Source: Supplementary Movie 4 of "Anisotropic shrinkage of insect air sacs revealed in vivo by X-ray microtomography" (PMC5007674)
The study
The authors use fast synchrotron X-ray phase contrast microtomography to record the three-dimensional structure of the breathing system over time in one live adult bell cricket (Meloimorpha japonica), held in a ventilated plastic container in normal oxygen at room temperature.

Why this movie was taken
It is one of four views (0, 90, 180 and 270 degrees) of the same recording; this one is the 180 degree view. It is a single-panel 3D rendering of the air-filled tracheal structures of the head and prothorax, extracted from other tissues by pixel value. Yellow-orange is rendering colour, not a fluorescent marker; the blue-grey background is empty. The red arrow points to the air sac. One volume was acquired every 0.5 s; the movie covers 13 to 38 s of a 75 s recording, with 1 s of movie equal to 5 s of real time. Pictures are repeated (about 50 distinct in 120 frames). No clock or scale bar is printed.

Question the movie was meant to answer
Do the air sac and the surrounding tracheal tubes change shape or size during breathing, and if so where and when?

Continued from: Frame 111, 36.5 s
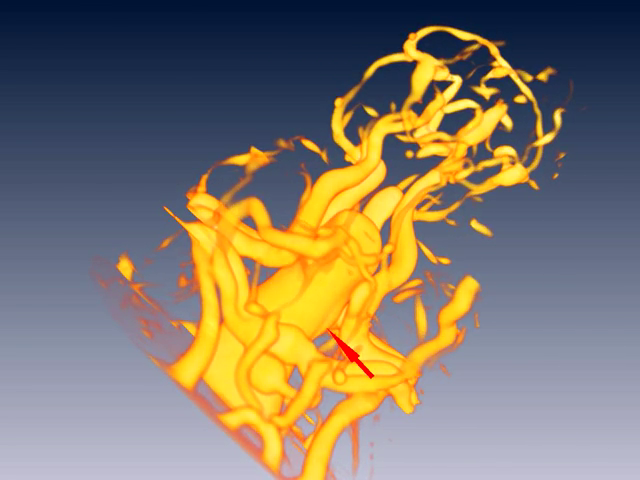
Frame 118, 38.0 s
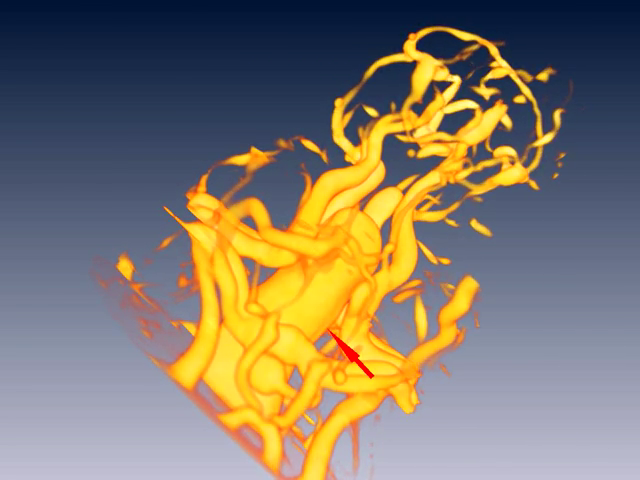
The air sac is recovering from the combined squeeze. The front pulse is over by about 36.9 s: the dent inside the arrowed side fades and the rounded tip moves forward. The rear follows more slowly, its margin moving outward through successive volumes, and at 38.0 s it has come nearly half of the way back. The recording shown ends before that refilling is complete.

Over 25 s, the rear of the sac was therefore compressed three times in strokes about 8.5 to 9 s apart, each drawing in, holding and refilling over several seconds. The head-side end was squeezed three times in short pulses about 11 s apart. The two are out of step, and the front recovers sooner than the rear.

The neck trunks, head loops and swollen head segments kept their calibre throughout, with only small shifts in the position of strands touching the sac. How much air each stroke moves is unknown from one view.

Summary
The cricket's tracheae carry air directly to its tissues, and its air sacs are thought to act as bellows. In insects generally, muscle contraction raises hemolymph pressure, which deforms weakly stiffened sacs more readily than ridged tracheae. Here the prothoracic sac stayed air-filled from 13 to 38 s and never collapsed, but it was compressed repeatedly in two different ways.

The rear part, at the arrow, pumped slowly. Its margin was fully out at 13 to 16 s, drawn in from about 17 to 19.5 s, out from about 20.5 to 24.5 s, in from about 25.5 to 28.5 s, out from about 30 to 33 s, in from about 34.5 to 37 s, and returning at 38 s. The strokes came about 8.5 to 9 s apart. The head-side end was squeezed in brief pulses of one to two seconds, strongest near 13.9, 25.2 and 36.3 s, about 11 s apart. The neck trunks and head branches kept their calibre throughout.

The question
Yes for the sac, and no visible change for the tubes. The rear of the sac changes shape and size along its arrowed side by nearly a tenth of its breadth, gradually and rhythmically. The head-side end is squeezed briefly and less often, and the two are not in step. The clearest comparisons are 14.9 s (rear out) with 18.1 s (rear in), 24.1 s (both expanded) with 25.2 s (front squeezed), and 33 s with 36.5 s (both ends squeezed). The companion views of the same recording show the same timing. The drawn-in form is probably the emptier one, but one view does not give a volume. Tubes touching the sac shift slightly in position without narrowing. Changes smaller than the detection limit, and those in the finest branches, cannot be excluded.

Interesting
1. The two ends of one sac keep different time. The front pulsed with the rear fully out at 13.9 s, starting in at 25.2 s and fully in at 36.3 s, so one pressure change shared by the whole body cavity is unlikely to drive both. Separate muscles, or walls of different stiffness, may be responsible. I am confident of the mismatch and unsure of the cause. Recording from prothoracic and neck muscles, hemolymph pressure and spiracles during imaging would test this.

2. The front squeeze may push air backward within the sac. The companion movie of the isolated sac shows its base widening briefly as its upper part narrows. If so, part of the pumping could mix air inside the sac and not exchange it with the outside. My confidence is low to moderate. Measuring the volume of the front and rear halves, and the total, across each pulse would separate mixing from net emptying.

3. Both rhythms are much slower than the roughly once-a-second abdominal ventilation of resting field crickets [PMC6863954]. The sac may respond to an occasional, different motor pattern, or this species or confinement may slow breathing. Faster pumping would also be poorly resolved by volumes 0.5 s apart. My confidence is low. Imaging several times faster, with simultaneous recording of abdominal movement, would show whether faster strokes are hidden, and low oxygen would test whether both rhythms speed up.

